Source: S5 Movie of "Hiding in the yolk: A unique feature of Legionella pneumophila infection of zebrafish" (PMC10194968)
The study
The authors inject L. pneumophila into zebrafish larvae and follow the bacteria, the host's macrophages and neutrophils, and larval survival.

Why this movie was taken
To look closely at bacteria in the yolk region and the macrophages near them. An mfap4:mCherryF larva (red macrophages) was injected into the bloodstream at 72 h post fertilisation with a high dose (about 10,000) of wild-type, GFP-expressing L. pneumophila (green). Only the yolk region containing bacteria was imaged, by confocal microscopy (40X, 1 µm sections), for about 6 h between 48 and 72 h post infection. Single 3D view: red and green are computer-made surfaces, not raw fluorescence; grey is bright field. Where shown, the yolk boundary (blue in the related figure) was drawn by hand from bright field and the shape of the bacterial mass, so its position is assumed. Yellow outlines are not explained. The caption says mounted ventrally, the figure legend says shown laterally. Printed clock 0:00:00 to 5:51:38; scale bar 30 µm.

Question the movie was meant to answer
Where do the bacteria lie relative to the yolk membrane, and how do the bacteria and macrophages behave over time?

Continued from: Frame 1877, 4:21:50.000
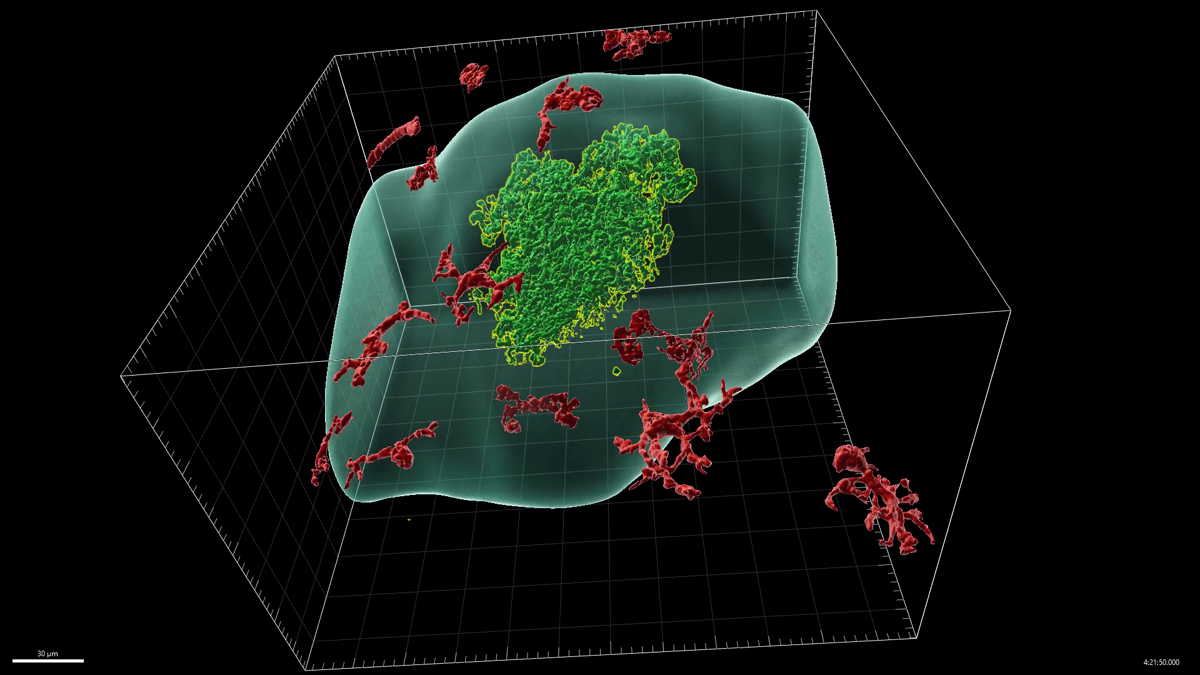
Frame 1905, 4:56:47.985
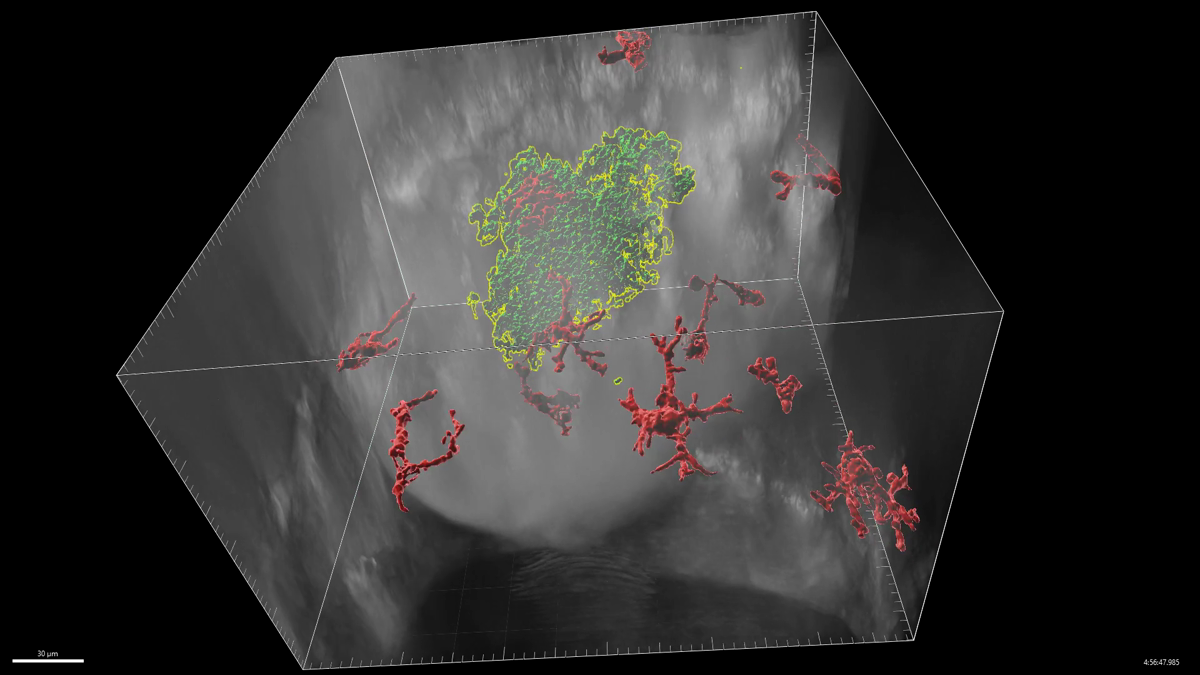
The macrophages return to the *Legionella* mass soon after dispersing, so they appear to visit it repeatedly without clearing it. Over 35 minutes, sampled only three times after 4:21, the cell at its margin stretches along the edge and then probably crawls to the near tip, where it branches over the bacteria. The smooth cell just beyond that tip draws in and sends a thin process toward it. A third macrophage appears across the notched lobes and ends compact over one of them, although the jumps between time points leave its path uncertain. Nearby, another bends into a hoop that then opens, showing how readily these cells reshape.

The mass keeps its outline, with no visible clearance or growth, consistent with a barrier or failed uptake; this face-on view cannot show whether the overlapping cells touch it. The isolated patch, left behind by the cluster that had moved with it, is tested again: at 4:41 an arm of the branched cell reaches it, at least in projection, and by 4:52 has withdrawn. This time the patch stays almost in place at about the same size, so the encounter neither removed nor carried it.

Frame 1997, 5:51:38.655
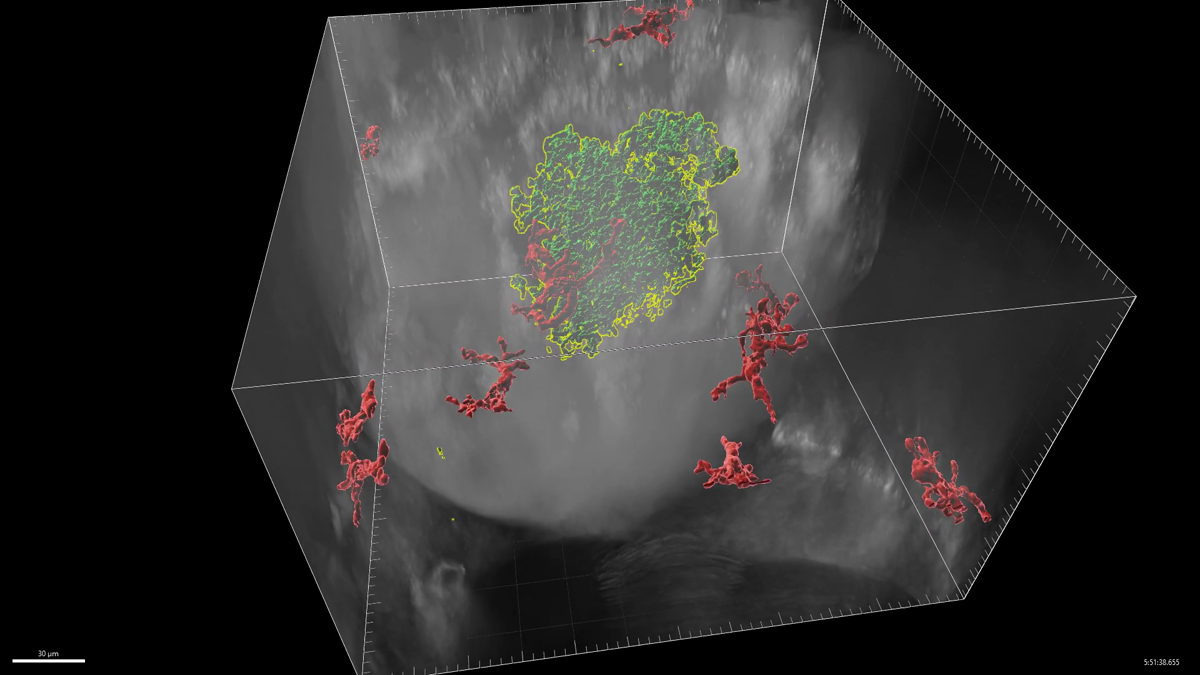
The macrophages end the recording as they began, visiting the *Legionella* mass and moving on without clearing it. In these 55 minutes the cell over its notched lobe leaves, and the mass is briefly almost bare. A macrophage then stretches across the near half and finally spreads branched arms along one side. Contact remains unresolved face-on, and the cells' unchanged outlines over the last eight minutes are one time point being redisplayed.

The mass keeps its two-lobed form. From the same viewpoint as the first frame, its overall footprint is within about 3% of the starting one. In rich broth *Legionella* can double in roughly two hours, which would visibly enlarge a freely growing mass over nearly six. Growth here is therefore probably slow or limited; the similar edge-on thickness at 1:21 and 4:21 also speaks against much inward thickening, though rising density could escape.

The isolated patch, steady until 5:38, vanishes by 5:43 after a macrophage cluster nears it, so uptake, masking or signal loss are all possible. Another patch appears at about 5:07 beside the former hoop-shaped cell and roughly triples in visible area within half an hour, too fast for cell division alone, so bacteria probably gathered there or came into detection. It remains when that cell withdraws, so this encounter shows no uptake.

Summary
The larval yolk is a nutrient store wrapped in the yolk syncytial layer. Here it appears to harbour a *Legionella* mass about 100 µm long, while mfap4-positive macrophages patrol outside. The mass was established at 0:00, probably by earlier local multiplication. Edge-on turns at 1:21, 2:51 and 4:21 show a shallow lens, about a quarter as thick as it is long, beneath the drawn outer face, with most macrophages along or above it and some standing tens of micrometres off.

Macrophages came and went, sampled about every nine minutes: one over the mass at 0:00 had left within half an hour and others crossed it by 1:21; cells gathered around 2:44, loosened by 2:51, dispersed by 4:21, then returned by 4:57 and again before 5:52. They switched between elongated and branched shapes, as expected of crawling and probing cells. The mass was never visibly cleared, and from the same viewpoint its footprint at the end is within about 3% of that at the start. Small patches outside it were less stable: one moved about 25 µm with a macrophage cluster, another fragmented and disappeared. The likeliest reading is that a barrier limits macrophage access to the main mass, but failed uptake remains possible. In other work, leukocytes likewise gather around *E. coli* inside the zebrafish notochord without reaching them (PMC4073276).

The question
The movie answers this partly. The turning views at 1:21:15, 2:51:33 and 4:21:50 support most bacteria lying just inside the yolk surface and most macrophages outside. However, the boundary was drawn partly from the bacterial mass, so containment is partly assumed. It was also redrawn for each turn, and near one corner the drawings differ by tens of micrometres although the yolk in bright field changes little. A few fragments protrude through it, and small patches lie outside.

The behaviour over time is clearer: macrophages remain motile and repeatedly visit, while the mass persists without detectable clearance or expansion (0:00 and 5:51:38 compared). True contact, uptake and slow growth or rising density remain unresolved. One larva, without a membrane marker or comparison strain, cannot show why macrophages fail to clear the bacteria.

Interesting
1. The mass barely expands in nearly six hours, and its edge-on proportions are similar from 1:21 to 4:21. Growth may have slowed through crowding, local depletion or confinement. I am fairly sure of the stable size, but not of the cause. Total GFP volume, a bacterial growth-rate reporter and longer imaging would test this.

2. A macrophage cluster persists beyond one corner of the yolk throughout, while other positions turn over. Edge-on it stands tens of micrometres off the yolk, so it probably sits in neighbouring tissue and could be a resident group or a favoured stopping place. I am confident of the occupancy, but not that the cells are the same. Photoconverting them and imaging uninfected larvae would tell.

3. Small bacterial patches outside the mass meet macrophages with different outcomes. One survived being covered at 1:48, was then displaced toward the mass at or under a cluster's arms between about 3:00 and 3:40, was left behind, and vanished by 5:43. Another was smaller after a macrophage visit near 2:34–2:44, then fragmented and was gone by 4:04, mostly with no labelled macrophage over it. So bacteria within reach may be moved or lost while the main mass is not. I am fairly sure of the displacement, but not whether the bacteria were inside the cell or who removed the others. Neutrophils, unlabelled here, crowd over a similar mass in another larva of this study and could act as carriers or consumers. Membrane and neutrophil labels, faster raw-fluorescence imaging and a pH-sensitive bacterial reporter would separate these.

